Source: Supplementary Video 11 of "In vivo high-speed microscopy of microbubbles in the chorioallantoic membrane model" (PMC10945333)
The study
The authors inject Definity microbubbles into veins of the chorioallantoic membrane (CAM) of living duck embryos grown outside the shell (days 11-13), apply one 5 ms pulse of about 1 MHz focused ultrasound (0.5-3.5 MPa), and film how bubbles and small vessels interact.

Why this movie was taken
It is one of a pair following a single vessel; Video 10 covers the sonication and this one is listed as recorded 1 minute afterwards. Brightfield, one panel, no fluorescent marker; contrast comes from the vessel and its blood cells. The printed clock runs from -25.0 to +24.9 ms. The legend says a 60 frames/s second camera was used, but the clock fits the high-speed camera (10,000 frames/s, 40x objective), so the camera is unsure. If this is the later recording, time zero is probably only the camera trigger, with no ultrasound pulse expected. Pressure for this vessel is not stated; there is no scale bar.

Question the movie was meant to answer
What do the vessel and the blood cells inside it look like, and how do the cells move, if at all, about a minute after sonication?

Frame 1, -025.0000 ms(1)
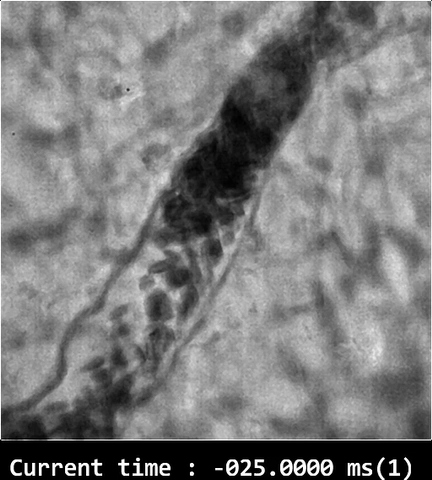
This is a small vessel of the duck chorioallantoic membrane, the embryo's gas-exchange organ, where heart-driven flow carries blood past a thin endothelial wall set in loose connective tissue. Its erythrocytes, which in birds are oval and nucleated, absorb light through their haemoglobin and so serve as natural flow tracers. Ultrasound-driven microbubbles can push and pull on such a wall, and cavitation can injure endothelium or disturb flow. If this is the recording made a minute after the pulse, it asks what persists once that forcing has ended.

The blood is now very unevenly distributed. Erythrocytes are packed into a dense, nearly opaque column in one stretch, while the neighbouring stretch holds loose single cells and small clusters in clear plasma, and cells crowd again at the far end. Freely flowing blood would usually spread its cells more evenly, so this suggests slowed or stalled flow, probably with cell aggregation or an early clot; one still cannot prove stasis or identify fibrin or platelets. Both walls can be traced along the sparse stretch, with no obvious spill of erythrocytes beside them, although a small leak or endothelial damage could go unseen. Whether the cells move must come from later frames.

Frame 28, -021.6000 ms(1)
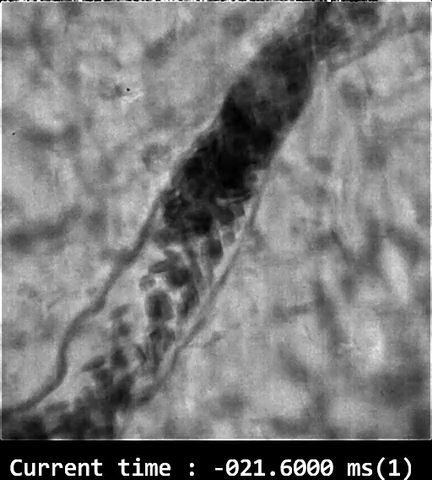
Flow in the vessel has nearly failed, while blood still runs through the capillary plexus beside it. Over these 3.4 ms the single erythrocytes and small clusters in the clear plasma keep the same positions and orientations, the edge of the packed column neither advances nor breaks up, and both walls keep their outline. Bird erythrocytes are known to be roughly 10 µm long, so blood moving at about 1 mm/s would have carried them about a third of a cell length, which should be visible here. A creep of 0.1 mm/s or less could go unnoticed, as could a brief lull between heartbeats.

In the tissue beside the column, by contrast, two out-of-focus, cell-sized bodies shift toward the side branch at the column's far end by about a fifth to a third of a cell length, while a smaller body nearer the wall stays put. They are probably erythrocytes in plexus capillaries at another depth, moving at somewhat under 1 mm/s. Driving pressure therefore still reaches this part of the membrane, which favours a local obstruction. No fresh bulging or collapse of the wall suggests active forcing.

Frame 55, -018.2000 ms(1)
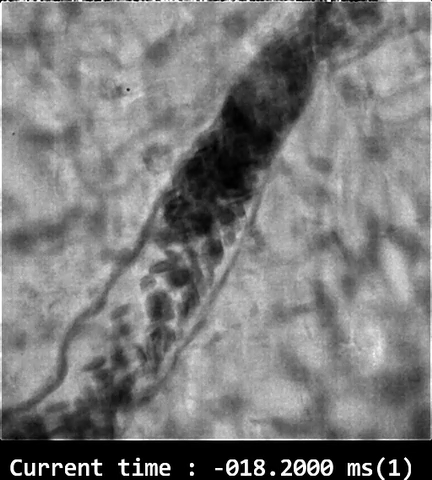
The blood in this vessel shows no clear movement, while the neighbouring plexus keeps flowing. Through another 3.4 ms the single erythrocytes and small clusters keep their tilt and their places to within what can be resolved, and the ragged end of the packed column neither sheds cells nor takes any up. Cells lying free in clear plasma should be the first to drift if plasma were moving past them, so the plasma must be nearly stationary too, unless these cells are stuck to each other or to the wall. With about 6.8 ms now covered on the printed clock, only drift of a few hundredths of a millimetre per second could still escape notice.

Both walls hold their outline, and no erythrocytes are seen leaving beside the packed column. In the tissue there, the two out-of-focus bodies advance by about another quarter of a cell length toward the side branch while the smaller body near the wall stays still. Capillaries around the vessel therefore still carry blood, so the slowing is not a general loss of flow.

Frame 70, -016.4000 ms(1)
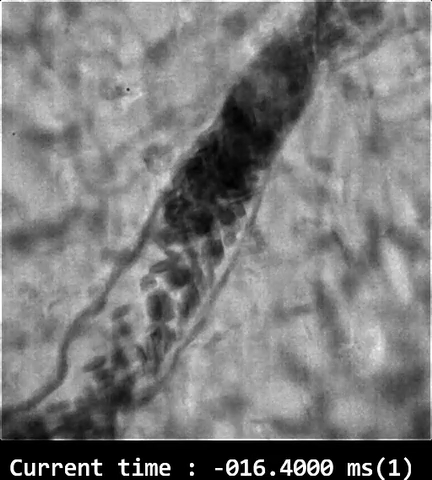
The nearly stalled blood begins to show a very slow creep toward the packed column. Measured against the walls, the crowd of cells at the end of the sparse stretch farthest from the column has moved toward it by about 0.2 µm in 8.6 ms if cells are 10 µm long, or a little over 20 µm/s, the loose cells nearer the column by less, and the column itself not at all. The shift is only just larger than the wander of still tissue, so it needs confirming. Outside the wall, plexus cells advance about a seventh of a cell length toward the side branch in 1.8 ms. A brief overall lightening affects vessel and tissue alike, so it is illumination.

The arrangement of the cells is itself informative. In the sparse stretch the erythrocytes lie mostly toward one wall and leave a broad strip of clear plasma along the other, whereas the packed column nearly fills the lumen. In flowing microvessels the cell-poor layer is usually thin and lines both walls, so this lopsided pattern probably formed as flow failed, perhaps by cells sticking to one another or to that wall. Settling or a last off-centre stream of cells could produce it too.

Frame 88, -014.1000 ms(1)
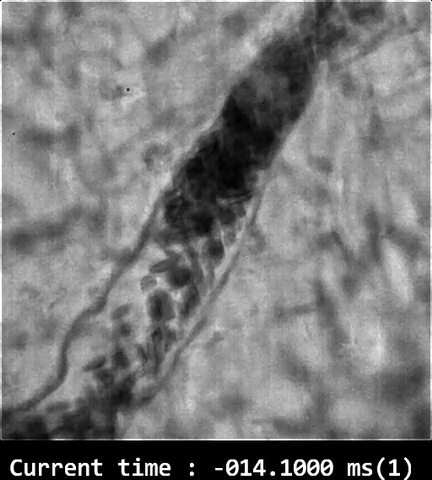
The loose erythrocytes keep creeping toward the packed column, too slowly to see between neighbouring frames. Relative to the walls, the farthest cells have now moved about 0.25 µm in 10.9 ms, while the column and its surrounding wall hold their places. Outside this wall, out-of-focus plexus cells advance about another fifth of a cell length toward the side branch in 2.3 ms, close to 0.9 mm/s, several tens of times faster. No blood cell is seen crossing the wall, though plasma leaking through damaged endothelium would be invisible without a tracer.

Avian embryo hearts at a comparable stage are known to beat roughly 200 or more times a minute, so the clip so far covers only a few percent of one cycle and a lull in the main vessel cannot be excluded on time alone. Flow in the plexus over the same few milliseconds makes a general lull unlikely. The uneven packing of the cells remains the better evidence that the slowing is lasting; it does not reveal whether a clot or jammed cells cause it.

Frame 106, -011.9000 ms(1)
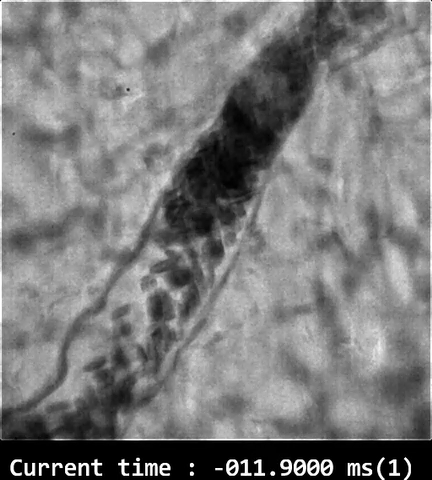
The blood in the vessel creeps on toward the packed column at roughly 20 µm/s, while the column and both walls keep their places. After 13.1 ms the farthest loose cells have gained about 0.3 µm, a few hundredths of a cell length; the whole field also sways together by a fraction of a micrometre, so this creep shows only relative to the walls. The plexus cells beside the column advance about a fifth of a cell length toward the side branch in these 2.2 ms.

The condition of the nearly resting cells adds something. Many of the separate erythrocytes in the sparse stretch are still dark, compact ovals, so they have kept their haemoglobin and their membranes are probably largely intact. Cavitation is known to be able to lyse red cells, but widespread lysis here would be expected to leave pale ghosts in place of these dark cells. Some lysis cannot be excluded, because emptied cells have little contrast and dilute free haemoglobin would hardly darken the plasma. The disturbance that persists is therefore seen mainly in how the cells are distributed and in how slowly they move.

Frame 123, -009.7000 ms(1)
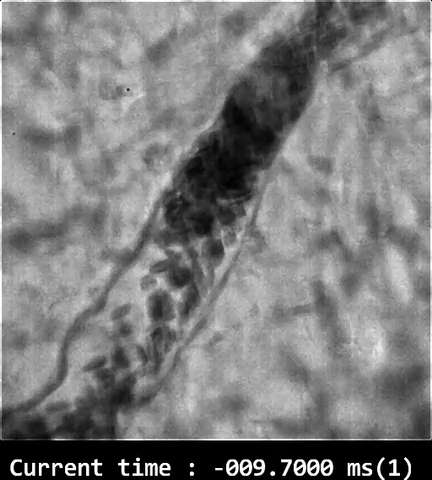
The vessel stays open while its blood creeps toward the packed column. Over 15.3 ms the farthest loose cells have approached it by nearly 0.4 µm and the nearer ones by less, so the train of cells is slowly closing up against a column that does not give way. Plexus cells beside it advance another fifth of a cell length in 2.2 ms; the leading one has reached the edge of the side branch and is losing contrast there.

The walls of the sparse stretch remain well apart around mostly clear plasma, with few cells to prop them open. Flow failure therefore has not gone with collapse of this segment. Pressure behind a blockage would hold it open and would also push the cells along, which fits the creep; tethering to the surrounding connective tissue could contribute. The indented wall along the clear plasma need not be injury: a similar indentation is already present before the pulse in the companion recording. The stretch that now holds the column looks roughly a fifth narrower than the matching stretch did then, which suggests local constriction, although the match between recordings is approximate.

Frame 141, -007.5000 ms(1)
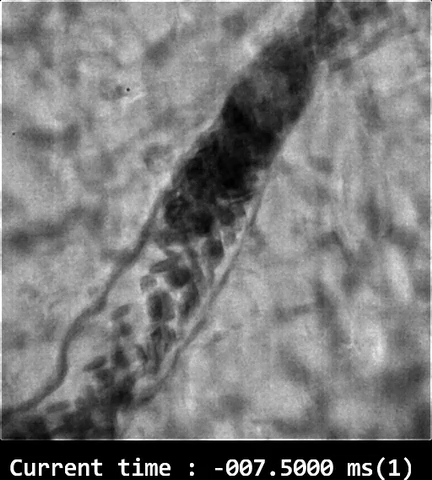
The loose erythrocytes continue their slow creep toward the packed column, about 0.4 µm at the far end over 17.5 ms, while the column and both walls keep their places. Plexus cells beside the column advance about another fifth of a cell length toward the side branch; the leading one has merged with the branch outline and the next follows it.

The way the cells lie adds to the case that flow had largely failed before this recording began. Elongated erythrocytes in the sparse stretch point in mixed directions, some along the vessel and others across it, and several hold these tilts close against their neighbours even as they creep. In flowing small vessels, shear tends to turn such oval cells along the stream, so this disorder would fit cells that have drifted together in very weak flow, perhaps sticking to one another. Because they move relative to the wall, most of the farther ones cannot be firmly fixed to it. Tumbling in weak or disturbed flow can also leave mixed orientations, so this is only supporting evidence.

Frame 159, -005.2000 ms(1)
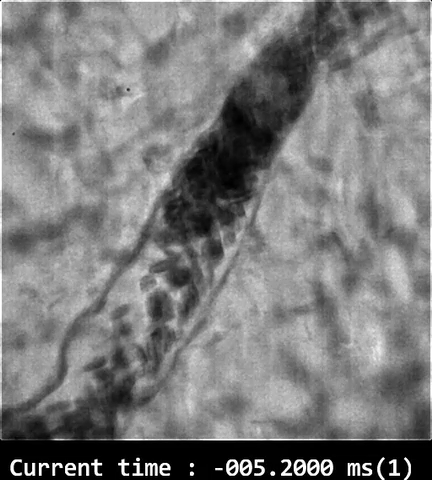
The blood in the vessel still only creeps. After 19.8 ms the far loose cells have moved nearly 0.5 µm toward the packed column, whose interior and ragged end hold their places along with both walls. In the plexus beside it, the next cell advances about a fifth of a cell length toward the side branch. A fleeting brightening affects vessel and tissue together, so it is illumination and not a change in the blood.

The packed column is not uniform inside. Its darkest part lies nearer the ragged end, while a paler patch farther along keeps the same shape and place. Because haemoglobin provides most of the absorption, that patch probably has fewer erythrocytes stacked in depth. It could be a plasma pocket or a shallower part of the lumen, or a mass of thrombocytes, the nucleated clotting cells of birds, which lack haemoglobin. Brightfield cannot tell these apart, so the patch is compatible with a clot but is not evidence for one.

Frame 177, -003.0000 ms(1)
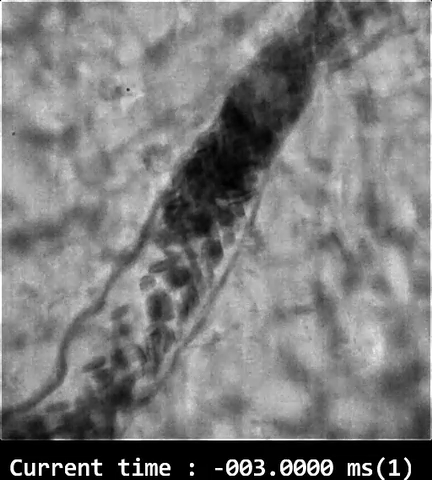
The loose erythrocytes have now crept about half a micrometre toward the packed column at the far end in 22 ms, about half that in the middle of the sparse stretch and hardly at all next to the column. A graded approach to a fixed mass is what cells pressed slowly against an obstruction would do. Both walls hold their outline, and plexus cells beside them advance about a fifth of a cell length toward the side branch.

A few bodies among the dark erythrocytes in the sparse stretch are paler and rounder, including one beside the clear plasma strip, and that one keeps its size and almost its place. It could be an erythrocyte that has lost haemoglobin or lies thin side to the light, or a thrombocyte or other white cell; brightfield cannot decide. A gas bubble seems less likely, as it would usually show a strongly refracting edge. No microbubble is recognisable in the clear plasma, although micron-sized bubbles could hide among the cells, so nothing here suggests bubble activity is maintaining the slow flow.

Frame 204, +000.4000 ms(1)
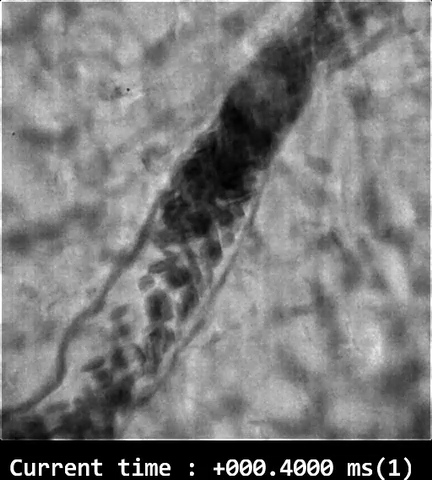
Nothing happens to the vessel as the clock passes zero: the loose erythrocytes keep creeping toward the packed column at about the same slow rate, having gained some 0.6 µm at the far end in 25.4 ms, and the column and both walls keep their places. In the companion recording of this vessel (Video 10) the pulse threw the whole field out of focus within a fraction of a millisecond of zero. Here sharpness and position do not jump, although only 0.4 ms has passed. This fits zero being only the camera trigger, with no pulse.

The faint, roughly cell-sized dark bodies in the tissue beside the column differ among themselves. The small one near the wall holds still and could be a stromal cell or an erythrocyte that escaped earlier, so past leakage is not excluded. Those farther out keep travelling toward the side branch, about a quarter of a cell length in this interval, and the second of them has come close to it, so they are most likely erythrocytes carried by the capillary plexus. Their motion also shows no jolt at zero.

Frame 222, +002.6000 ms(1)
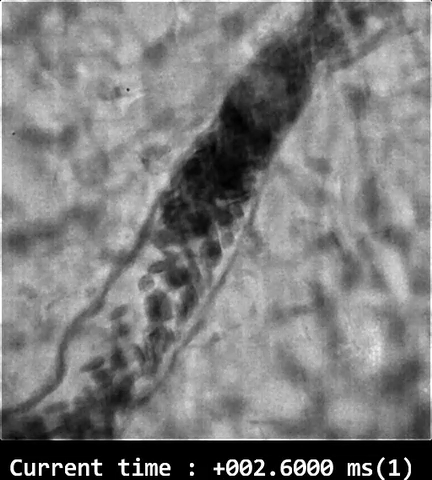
The blood creeps on unchanged through the first 2.6 ms after zero. The loose erythrocytes have gained a little under 0.7 µm toward the packed column at the far end over 27.6 ms, keeping their tilts, while the column and both walls hold their places. Plexus cells beside the column advance about an eighth of a cell length toward the side branch.

This stretch tests the meaning of zero better than the last one. Sound crosses a few centimetres of water or tissue in tens of microseconds, so a 5 ms pulse fired at zero would be about halfway through by now. In the companion recording the pulse blurred the whole field throughout this period; here the cells stay as sharp as before and neither the free cells nor the thin wall is jostled. Zero is therefore very probably only the camera trigger, as expected for the later recording. The slow flow looks like a state left from before, not a response under way.

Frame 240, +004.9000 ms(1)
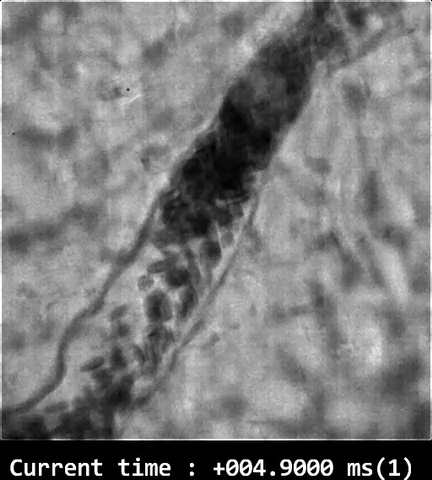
The blood still creeps toward the packed column through 4.9 ms after zero, nearly 0.7 µm at the far end over 29.9 ms, while the column and both walls keep their places. A 5 ms pulse fired at zero would now be almost over without having blurred the field, jostled a cell or flexed the wall, which settles zero as only the camera trigger. Plexus cells move on toward the side branch by about an eighth of a cell length.

The packed column's setting offers one possible reason for its position. Beyond the paler patch, the vessel seems to narrow where what looks like a side branch meets it. Cells are known to crowd at narrowings and junctions when flow weakens, so the column may have jammed there, with or without clotting. The direction fits: the loose cells creep toward the column and junction, and the cells in the companion recording also moved this way before the pulse, so the junction lies on the downstream side of the column.

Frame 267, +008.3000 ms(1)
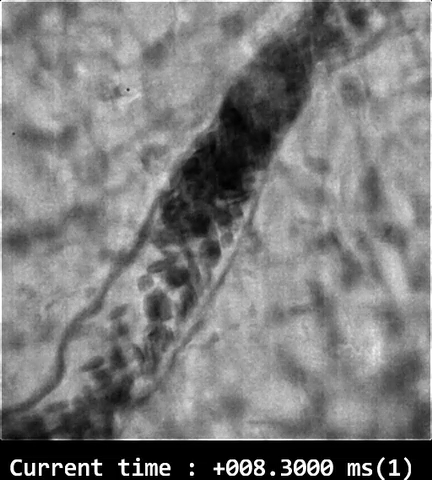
The blood in the main vessel only creeps, while erythrocytes in the surrounding plexus keep flowing. The loose cells have gained about 0.75 µm toward the packed column at the far end over 33.3 ms, whereas the column and both walls keep their places.

Outside the wall beside the column, the out-of-focus, cell-sized body near the side branch moves toward that branch and looks rounder, and an elongated body farther back moves the same way, each by roughly a fifth to a quarter of a cell length in 3.4 ms. A smaller body between them and the wall stays put, so this is not whole-tissue movement. These are most likely erythrocytes travelling and perhaps turning in capillaries at another depth, at very roughly 0.6-0.8 mm/s. The main vessel's cells move tens of times more slowly, so the slowing is local and the embryo still supplies driving pressure.

A 5 ms pulse fired at zero would now be over, with no visible effect on vessel or blood.

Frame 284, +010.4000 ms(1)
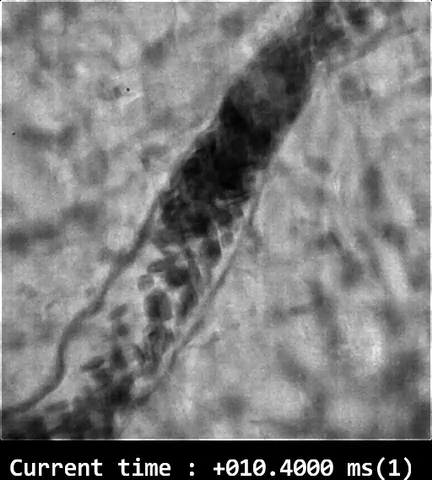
The plexus beside the vessel keeps flowing, while the blood in the main vessel creeps. Over these 2.1 ms the elongated body and the body near the side branch each move toward the branch by roughly an eighth to a fifth of a cell length, about 0.6-0.9 mm/s, and the small body near the wall stays put. Erythrocytes in capillaries are a better explanation than blur, because the direction is maintained and still structures beside them do not share it.

The loose erythrocytes in the main vessel have approached the packed column by about 0.8 µm at the far end over 35.4 ms, and the column's ragged end and both walls hold their places. The contrast between the two beds supports an obstruction confined to this vessel, with blood finding other routes through the plexus, although the frames do not show where those capillaries connect.

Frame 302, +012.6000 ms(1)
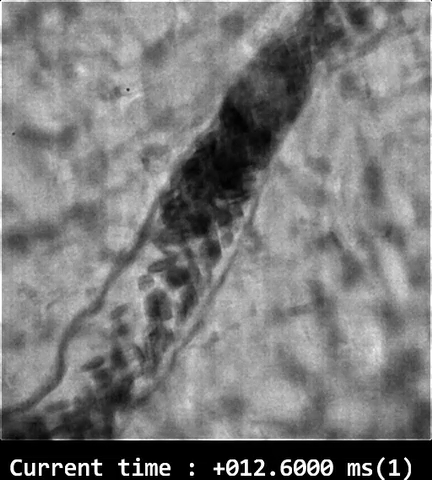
The blood in the main vessel still creeps toward the packed column, now by some 0.85 µm at the far end over 37.6 ms, or about 22 µm/s, while the ragged end of the column and both walls hold their places. The clip so far is much less than one heartbeat, so this rate need not be the average over a cycle.

In the tissue beside the column, the elongated body and the one near the side branch each move about a sixth of a cell length closer to that branch in 2.2 ms, roughly 0.7 mm/s. The plexus therefore carries erythrocytes some thirty times faster than the vessel beside it. Normally the larger vessel would be expected to be the faster path, so resistance in this vessel has probably risen, through jammed cells, a clot or constriction.

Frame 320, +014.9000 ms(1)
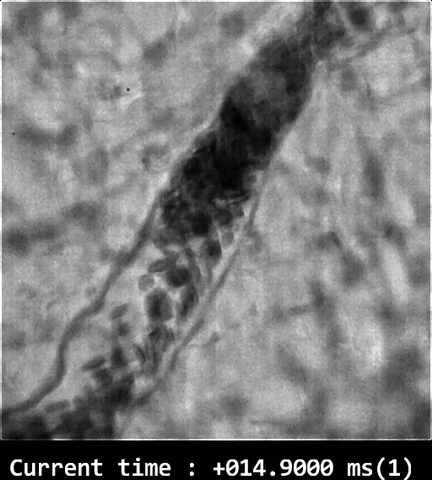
Erythrocytes in the neighbouring plexus keep moving past the nearly stalled vessel. The elongated, out-of-focus body beside the packed column advances toward the side branch by very roughly a sixth of an erythrocyte length over 2.3 ms, and the body near the branch moves toward its outline, while the smaller body between them and the wall stays put. That contrast argues against tissue or camera movement. At this rate the plexus cells travel at roughly 0.7 mm/s.

The loose erythrocytes in the main vessel have crept about 0.9 µm toward the packed column at the far end over 39.9 ms; the column and walls hold their places. Nearby capillaries receive driving pressure, which favours a local obstruction or a bypassed vessel over general circulatory failure. Passing cells that overlap in depth could distort the apparent speed, but they too would imply flow. A clot remains unproven by these frames.

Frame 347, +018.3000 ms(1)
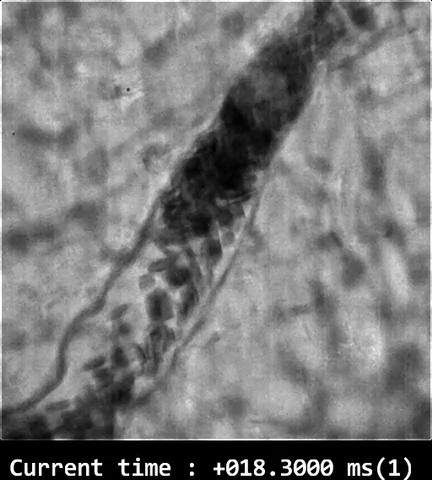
The plexus beside the vessel keeps carrying cells while the blood in the main vessel creeps. Over 3.4 ms the elongated body moves toward the side branch by roughly a quarter of a cell length, somewhat under 1 mm/s, and the smaller body between it and the wall stays put. The body ahead of it merges with the outline of the branch, as the first one did earlier, and a faint dark patch remains behind it, perhaps another erythrocyte in an out-of-focus capillary, though contrast between overlapping cells could look the same. A succession of bodies along one path is what a perfused capillary would show.

The loose erythrocytes have gained a little over 0.9 µm toward the packed column at the far end over 43.3 ms. The ragged end of the column and both walls hold their places, so perfusion around a locally obstructed vessel remains the best reading.

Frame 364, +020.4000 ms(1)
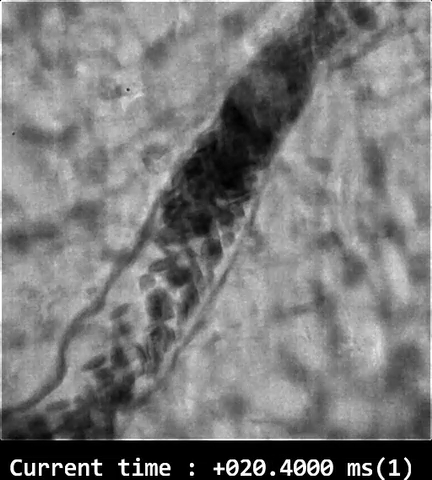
The blood in the main vessel creeps on: the far loose erythrocytes have moved nearly 1 µm toward the packed column in 45.4 ms, a rate of about 20 µm/s, while the column, its paler patch and both walls hold their places. Nothing in the column yields as the cells come up behind it, so it behaves as a firm plug on this time scale, whether or not it has clotted.

In the tissue beside the column, the elongated body advances by about another sixth of a cell length toward the side branch in 2.1 ms, somewhat under 1 mm/s. The darker patch nearer the branch does not develop into a clearly following cell. Plexus flow therefore continues past the slowed vessel, which supports a local obstruction.

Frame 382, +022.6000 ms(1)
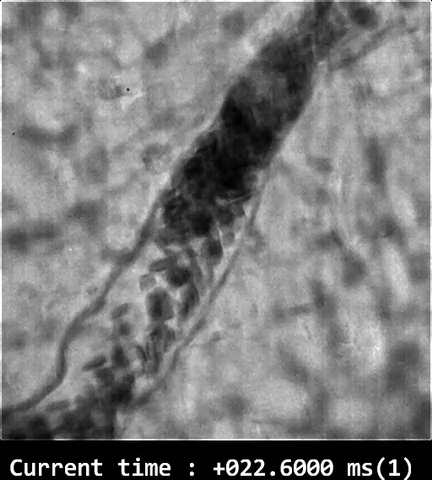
The surrounding plexus keeps flowing beside the nearly stalled vessel. The elongated body moves about a sixth of its neighbours' cell length closer to the side branch in 2.2 ms, while the smaller body between it and the wall stays put. If an erythrocyte is about 10 µm long, that is roughly 0.7-0.8 mm/s, in the same direction as every earlier shift, which random flicker would not preserve.

In the main vessel the far loose erythrocytes have crept about 1 µm toward the packed column over 47.6 ms, and those nearest the column only about a fifth as far. The ragged end of the column and both walls hold their places. This pattern favours a local block with some pressure still behind it over complete circulatory arrest, without showing whether a clot, jammed cells or adhesion holds the column together.

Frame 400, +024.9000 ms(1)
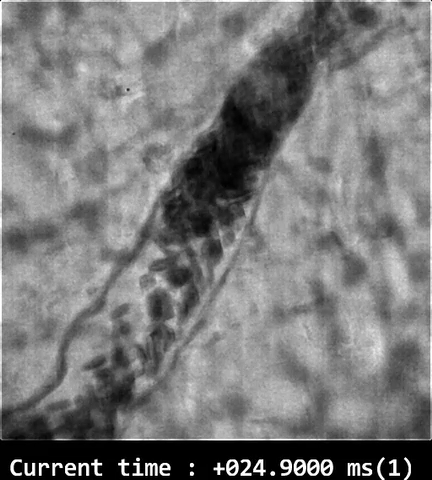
The blood in the main vessel is still creeping as the clip ends. The far loose erythrocytes have moved about 1 µm, a tenth of a cell length, toward the packed column over the full 49.9 ms, roughly a sixth of a heartbeat at a typical avian embryo rate, while the column and both walls hold their places. Beside the column, the elongated plexus body advances about another seventh of a cell length toward the side branch.

The movie therefore shows an open vessel with discernible walls, unevenly packed blood and very slow movement, about 20 µm/s, toward a fixed plug, next to capillaries flowing tens of times faster. Jammed or adherent cells, or a clot, could hold the plug there, and the frames cannot choose among these or prove that sonication was the cause. The speeds depend on the clock. The companion recording, in which the pulse visibly lasts 5 ms, shows the same illumination flicker at the same spacing, so the printed high-speed clock is probably right; at 60 frames/s the clip would span about eight seconds and all speeds would be far lower.

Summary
In this chorioallantoic vessel the blood has almost stalled behind a packed plug, while out-of-focus capillaries beside it still flow. From -25.0 to +24.9 ms the packed column and both walls hold their places. The loose erythrocytes creep toward the column, the farthest by about a tenth of a cell length (1 µm, or 20 µm/s, if cells are 10 µm long), those nearest it hardly at all. The creep is too slow to see between frames and appears only when motion is measured against the walls. Nothing jolts the cells, flexes the wall or blurs the field at zero, whereas in Video 10 the pulse blurred the whole field for 5 ms; zero here is only the camera trigger.

In the adjacent tissue three dark bodies advance one after another toward the side branch in every interval, covering very roughly four erythrocyte lengths over the clip, or 0.7-1 mm/s. Other bodies across the vessel move too, more slowly. Brightening recurs every 3.3 ms here and at the same spacing in Video 10, whose 5 ms pulse confirms a high-speed clock, so the printed clock is probably right. Driving pressure therefore persists, and the slowing is local to this vessel.

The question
The vessel is open, with traceable, partly indented walls; a similar indentation is present before the pulse in Video 10. The stretch holding the column looks roughly a fifth narrower than the matching stretch did then, though the match is approximate. Erythrocytes are crowded at both ends and lie sparse and mixed in orientation between, many still dark and compact. They move slowly in the same direction as before the pulse: in Video 10 they travelled several times faster, at roughly 0.1 mm/s, before and just after it.

This fits the supplement's description of clot formation with vasoconstriction and much reduced flow. The clip covers only a fraction of a heartbeat; at 60 frames/s its 500 clock steps would span about eight seconds. The frames cannot identify fibrin or thrombocytes, prove what caused the plug or exclude plasma leakage.

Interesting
First, the loose cells close up against a column that does not yield. A porous plug that lets some plasma through, or a vessel slowly filling behind a dead end, would both do this. Confidence is high for the creep and low for the mechanism. A fluorescent plasma tracer would show whether plasma crosses the column.

Second, flow continues beside an obstructed vessel, so blood may be diverted through the capillary plexus. I am confident of the movement, less so that each body is a single erythrocyte. The travelling bodies fade one after another at the side-branch outline, and the column's far end changes its outline while they pass, probably because cells cross at another depth. Focusing through depth for several heartbeats would map the open paths.

Third, the sparse erythrocytes crowd toward one wall and stay disordered. They may adhere to one another or have settled; firm adhesion to the wall is unlikely for the farther cells, which creep along it. In tumour vessels treated with microbubbles, red cells that formed slow or trapped masses were scored as clots, yet these were rare (PMC9800738). Thrombocyte and fibrin labels, gentle flow restoration and sham controls could separate clotting, adhesion and passive jamming.

